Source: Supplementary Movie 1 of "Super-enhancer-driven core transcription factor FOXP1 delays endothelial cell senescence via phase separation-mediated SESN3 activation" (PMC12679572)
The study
The authors study ageing of human umbilical vein endothelial cells in culture and in mouse arteries, and ask how FOXP1 acts in these cells. Part of the work looks at how the FOXP1 protein is arranged inside living cells.

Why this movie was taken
It is part of the basic description of FOXP1 behaviour in live cells. Cells express FOXP1 fused to the green fluorescent protein EGFP, so green reports where the fusion protein is. No other marker is shown, and no drug treatment is mentioned for this movie. Cells were probably immortalised human umbilical vein endothelial cells (HUVECs-SV40), as in neighbouring figure panels; HEK293T cells were also used in the study and the caption does not say which. Live imaging used a Leica SP8 confocal microscope (488 nm). Single panel, black background. A fixed label reads 0-30 min; no running clock and the frame interval is not given. Scale bar 10 µm.

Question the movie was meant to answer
How is EGFP-FOXP1 distributed in a living cell, and does its arrangement change over time, and if so how?

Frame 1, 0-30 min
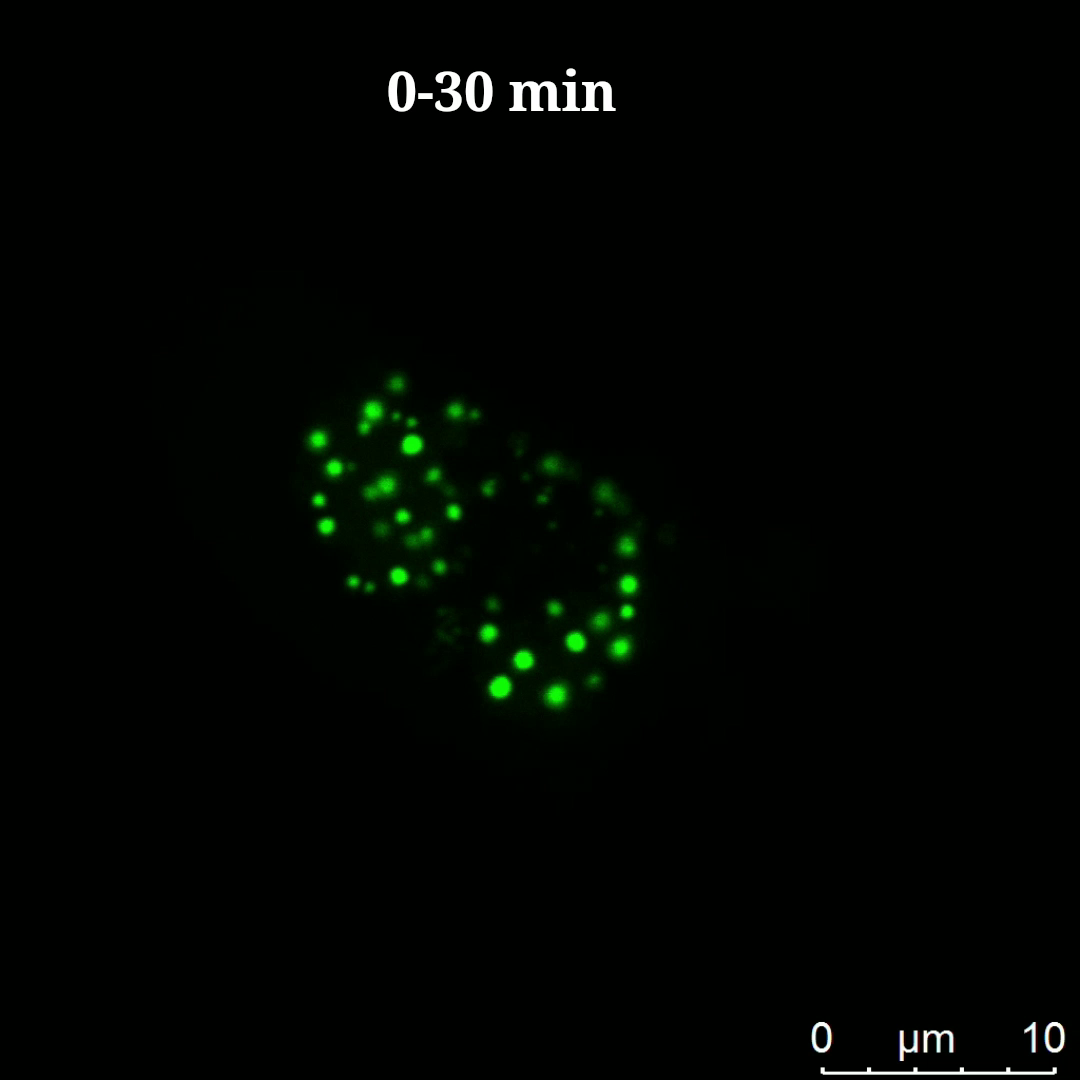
FOXP1 is a forkhead transcription factor that normally works in the nucleus, where it binds DNA through its forkhead domain, pairs with itself or related FOXP proteins through a leucine zipper, and often represses its target genes. Its long, glutamine-rich N-terminal part is predicted to be largely disordered, and in other transcription factors such regions make many weak contacts that can gather the protein into condensates. This cell makes EGFP-FOXP1, and the movie tests whether the protein's arrangement is fixed or changes over half an hour.

At the start, most of the detectable fusion protein is already concentrated in several dozen separate bodies, with very little signal between them. The bodies range from barely resolved specks to nearly 1 µm across, and the brightest are strikingly round, as expected if surface tension shapes a liquid-like droplet. Dimmer, blurred ones probably lie outside the focal plane. Together they fill a region about 16 µm long, probably one nucleus, although no DNA marker confirms this and two lobes or adjacent nuclei are possible. The signal-poor area between the two groups could be a nucleolus.

Roundness alone cannot exclude solid aggregates, especially if the fusion is overexpressed. Bodies that touch, merge and become round again would favour liquid behaviour.

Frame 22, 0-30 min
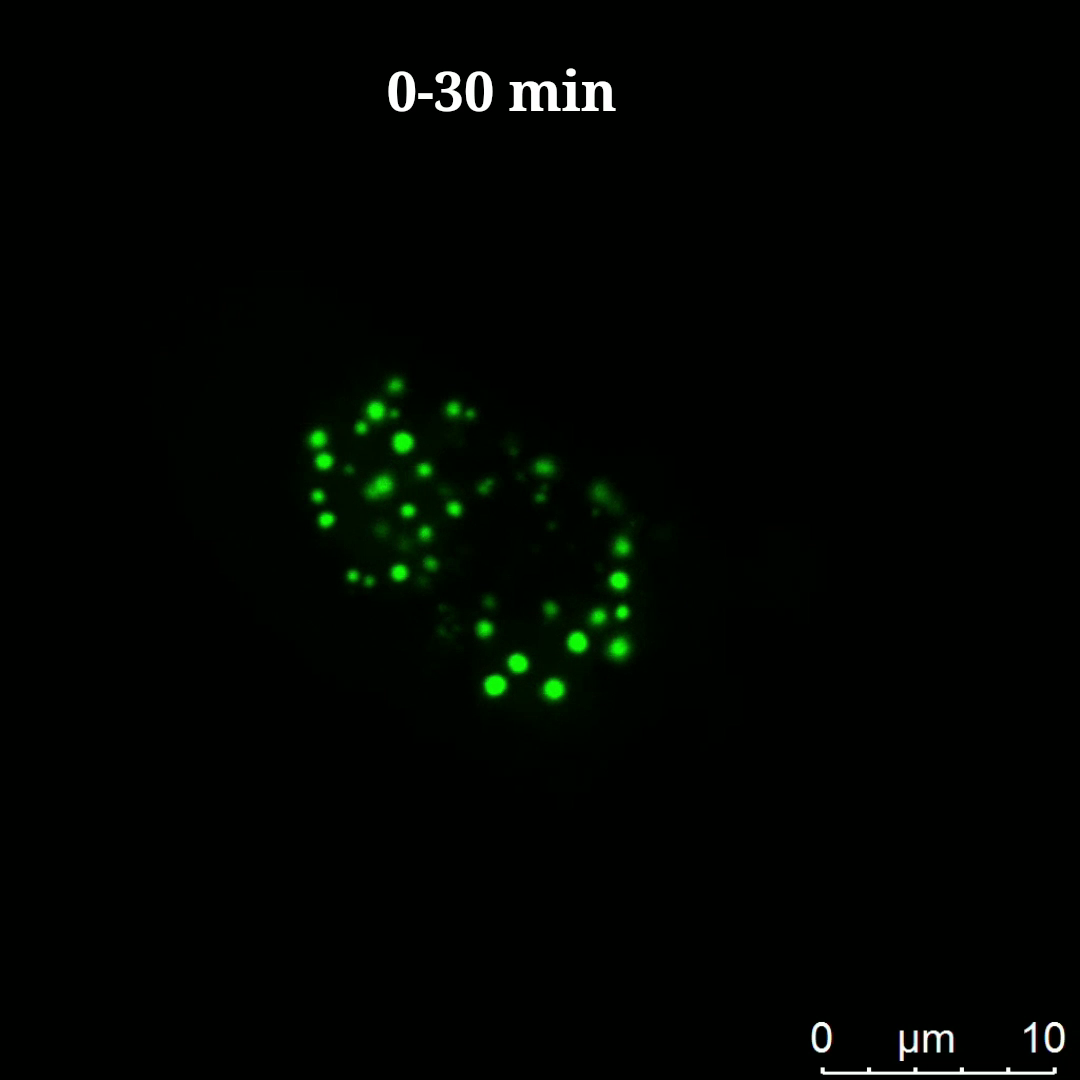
The FOXP1 bodies are mobile but mostly keep their identity over this interval. Both groups drift slightly in the same direction, by about 0.15 µm, probably because the nucleus moves, and individual bodies jostle on top of this, usually by about 0.1 µm and at most by about half a micrometre between successive images. Two at the outer edge close from about 1.4 to 1.0 µm centre to centre, and a central pair draws further into overlap without rounding up. Such short steps are slow for bodies this small, as expected if chromatin hinders them, but the interval is too brief to tell a cage from slow free diffusion.

Two small bodies disappear. A speck about 0.9 µm from a bright body in the upper group is lost first; its neighbour barely changes in size. Then a dim body in the lower group fades as it moves, and is gone although it was last seen about 1.5 µm from its nearest bright neighbours, too far to have been touching them. Coalescence is possible for the first, but for the second dissolution or movement out of focus is at least as likely. Neither is therefore evidence of liquid behaviour. Most protein stays condensed throughout.

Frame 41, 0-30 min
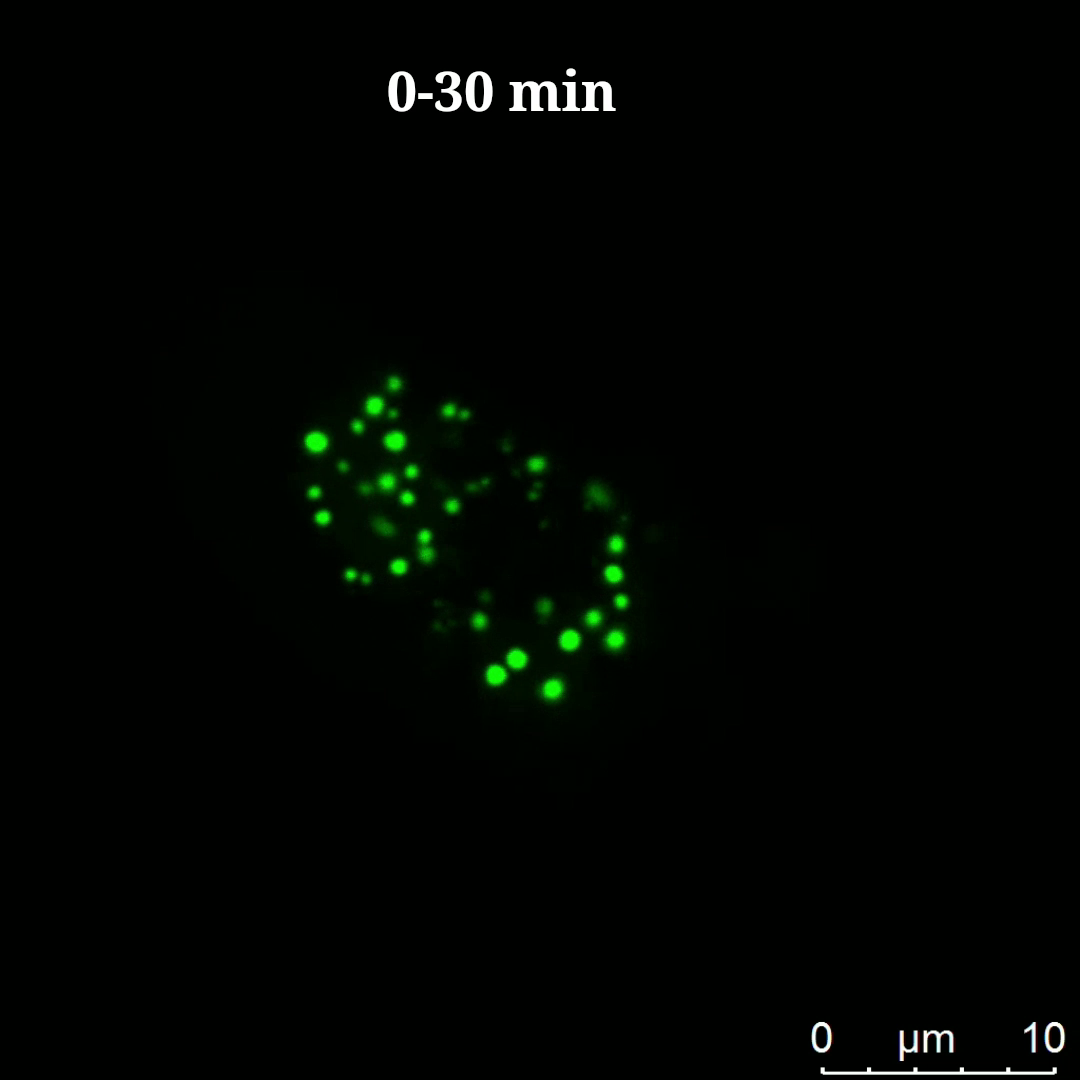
The FOXP1 bodies now behave like liquid droplets. The two at the outer edge that had drawn to about 1.0 µm apart become one larger, nearly round body at their former position, while their neighbours stay in place. The product is about 1.0 µm across, up from roughly 0.8 µm each, close to the 1.26-fold widening expected if two equal spheres pool their volume, although bright signal makes these sizes approximate. This is stronger evidence for coalescence than the earlier disappearances. Surface tension probably rounded the pair faster than the frame interval, since no dumbbell is caught.

Closeness alone does not ensure fusion. The overlapping central pair separates again to about 0.9 µm, so it probably lay at different depths or touched without joining. Two large bodies in the lower group approach to about 1.1 µm but remain distinct. Two dim bodies give way to one elongated patch, perhaps another merger outside focus. Encounters, probably limited by chromatin, seem to set the pace of coarsening.

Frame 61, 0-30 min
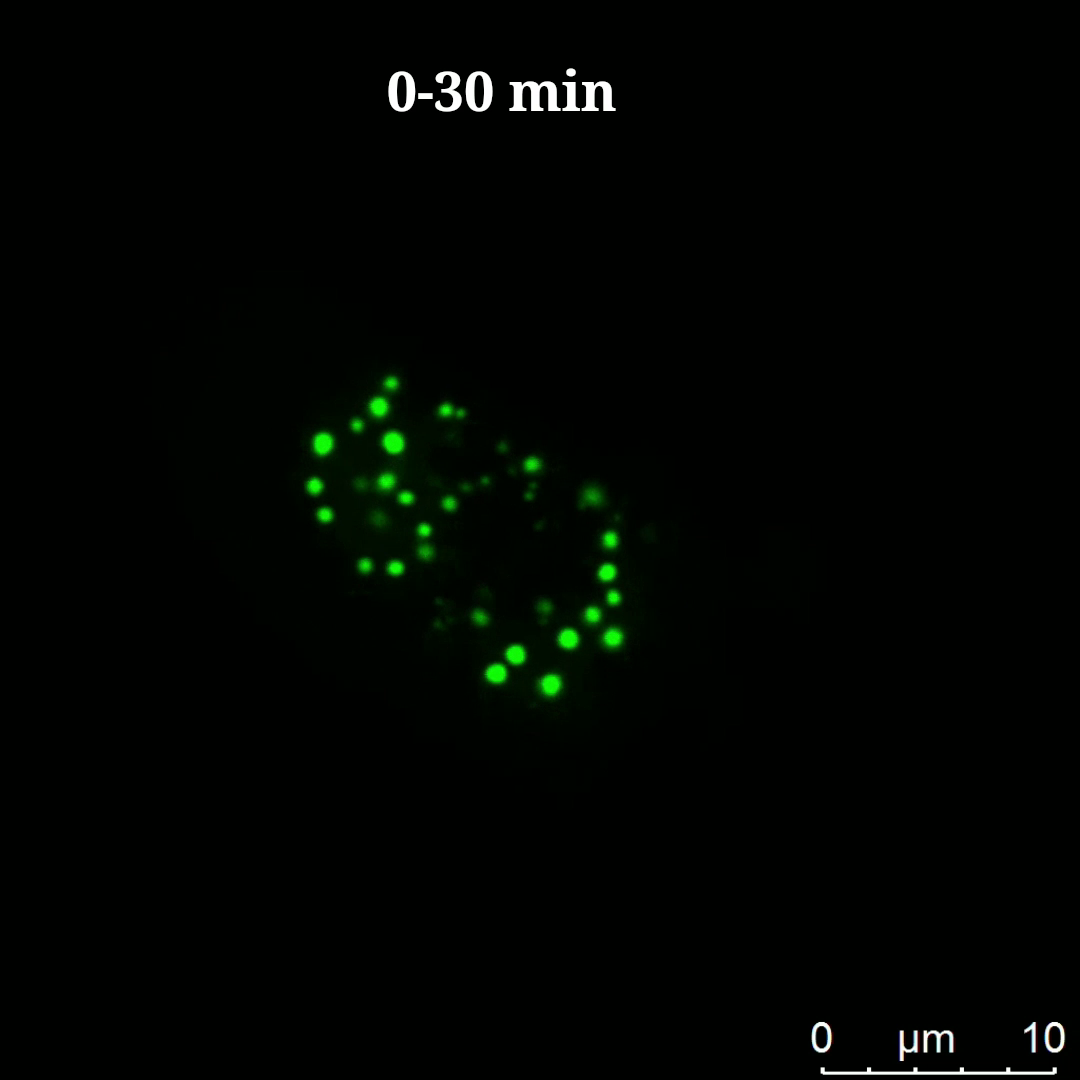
The FOXP1 droplets keep coarsening by coalescence, and one merger now shows the joined intermediate that earlier events lacked. At the outer edge of the upper group, a dim speck moves about 1 µm to a small body, the two touch as an unequal dumbbell, and they end as one rounder, larger body. Solid particles could stick together but should not relax like this, so the protein probably flows under surface tension.

Two more mergers are likely. A close pair at the lower rim of this group becomes one body, and a medium body closes from about 1.5 to 1.2 µm from a bright neighbour, then disappears as that neighbour widens from about 0.8 to 0.9 µm, about the increase expected if it took in the missing volume. The speck beside another bright body is also lost, but its fate is unclear.

The large pair in the lower group stays separate at about 1.2 µm, as do several closer pairs, so chromatin or depth probably still limits contact. Fewer, larger droplets remain, mainly in the upper group.

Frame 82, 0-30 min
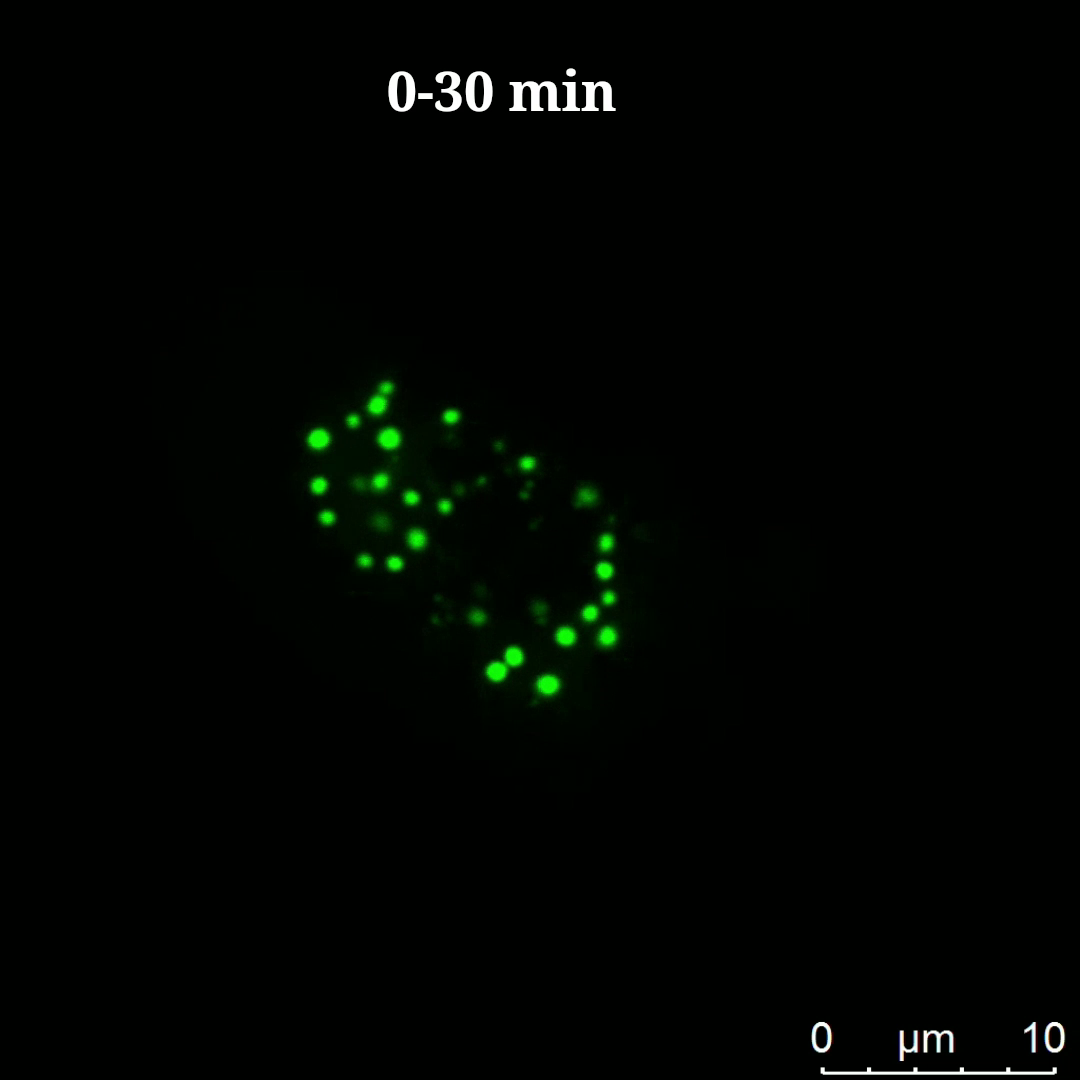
FOXP1 droplets continue to coalesce, and two more neighbouring pairs in the upper group become single bodies. At the inner rim, a small bright droplet and a dimmer one about 1.0 µm away join first as a lopsided, elongated body, which then becomes rounder and larger than either partner. Near the upper edge, a droplet and the speck about 0.6 µm beside it become one oval body that has only partly rounded. These unfinished shapes suggest that relaxation can take about as long as the interval between frames, so viscosity probably slows surface tension. The dimmer partner may also have shifted in depth, so volumes cannot be compared exactly.

Other pairs approach without fusing. A small droplet at the outer tip closes from about 1.2 to 0.8 µm from its larger neighbour, and the large lower pair now sits edge to edge at about 1.0 µm, still distinct. Another upper pair moves apart, from about 1.1 to 1.5 µm, so encounters still look like random local motion, probably limited by chromatin.

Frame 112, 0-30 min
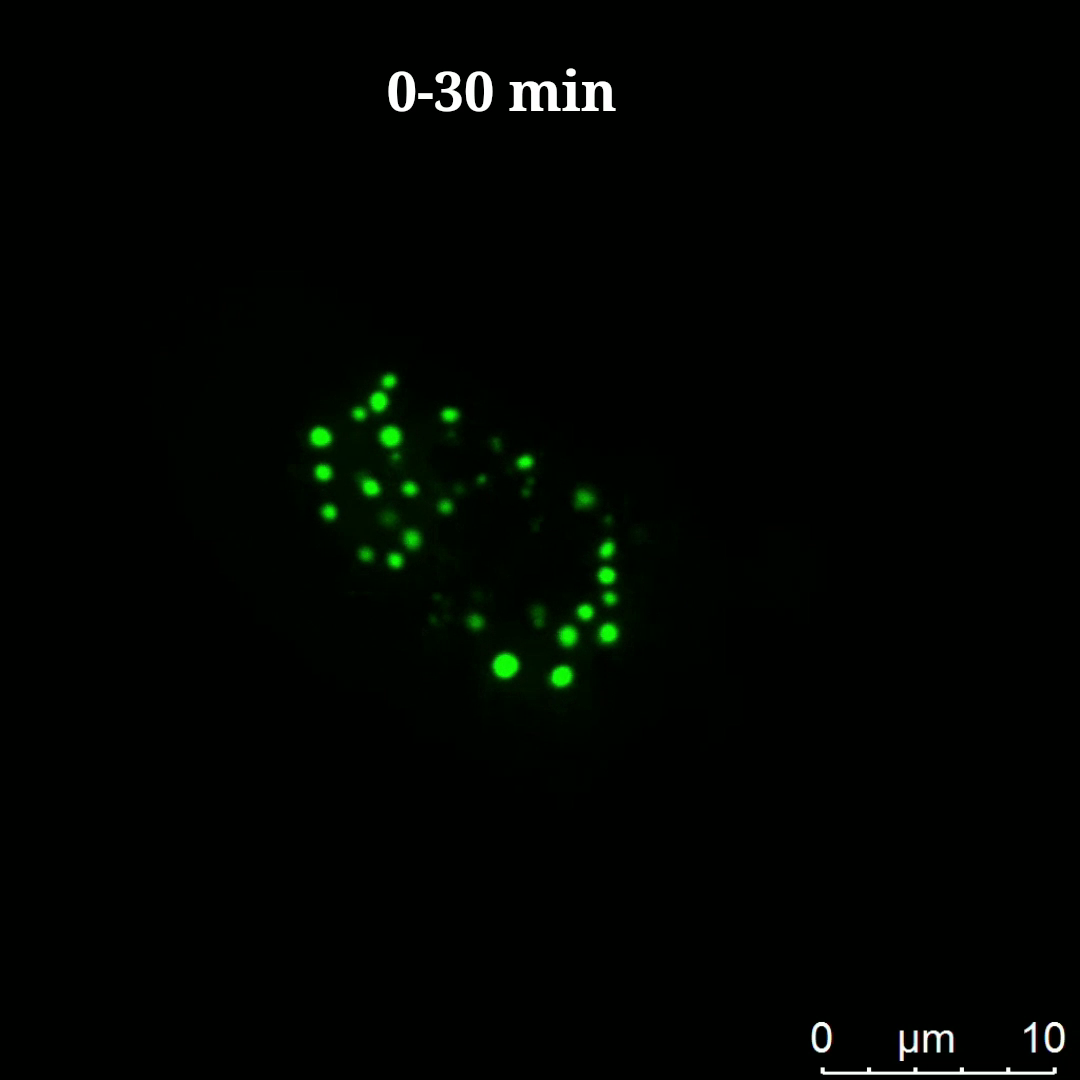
The two largest FOXP1 droplets in the lower group, which had stayed separate through several close approaches, now fuse, giving the clearest evidence yet of liquid behaviour. From about 1.0 µm apart, they join as a smooth oval that becomes progressively rounder and ends nearly spherical. The product sits almost exactly midway between its parents and is about 1.1 µm wide, against 0.85 to 0.9 µm before, so it probably holds the pooled volume of both. Such full relaxation argues against rigid aggregates, although the interior could still be quite viscous.

The long wait at close range suggests that contact, more than rounding, limited this merger; chromatin between the droplets or a depth offset probably held them apart.

Elsewhere, most droplets only jostle. The outer-tip pair separates again from about 0.8 to 1.0 µm, and the third large lower droplet shifts about 0.7 µm. In the upper group, a medium droplet comes to overlap a dim neighbour, but fusion is not established.

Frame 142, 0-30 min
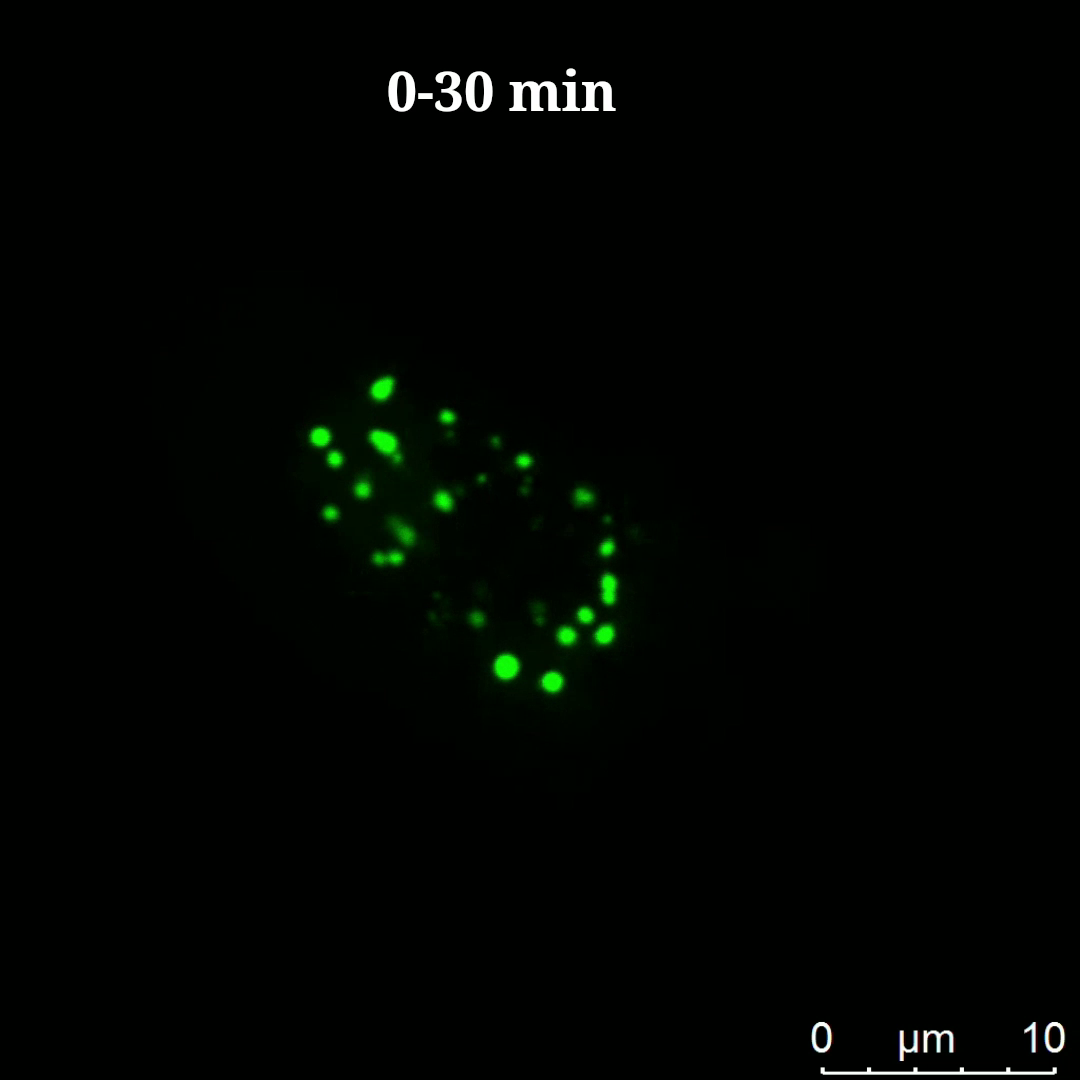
The FOXP1 droplets coalesce in a burst, mostly in the upper group, and several mergers are caught at different stages. The outer-tip pair, which had approached and parted before, finally touches as a dumbbell and becomes a pear-shaped body. Two nearby inner droplets about 1.7 µm apart close the gap, join end to end about twice as long as wide, and become a compact oval. Another small droplet crosses a similar distance to a large neighbour, and the two are now one lopsided body. Contact probably remains the slow step, with shape relaxation following over roughly a frame interval or longer; that interval is about 2 min if the movie's distinct images evenly span its 30 min.

Other contacts are less certain. In the lower group, two droplets close from about 1.0 to 0.6 µm but keep a narrow waist, so fusion may be just starting or they may only overlap. Two dim upper bodies become a blurred streak, while another pair reaches about 0.7 µm and remains distinct. The large product of the earlier lower fusion stays round and similar in size, consistent with a relaxed droplet.

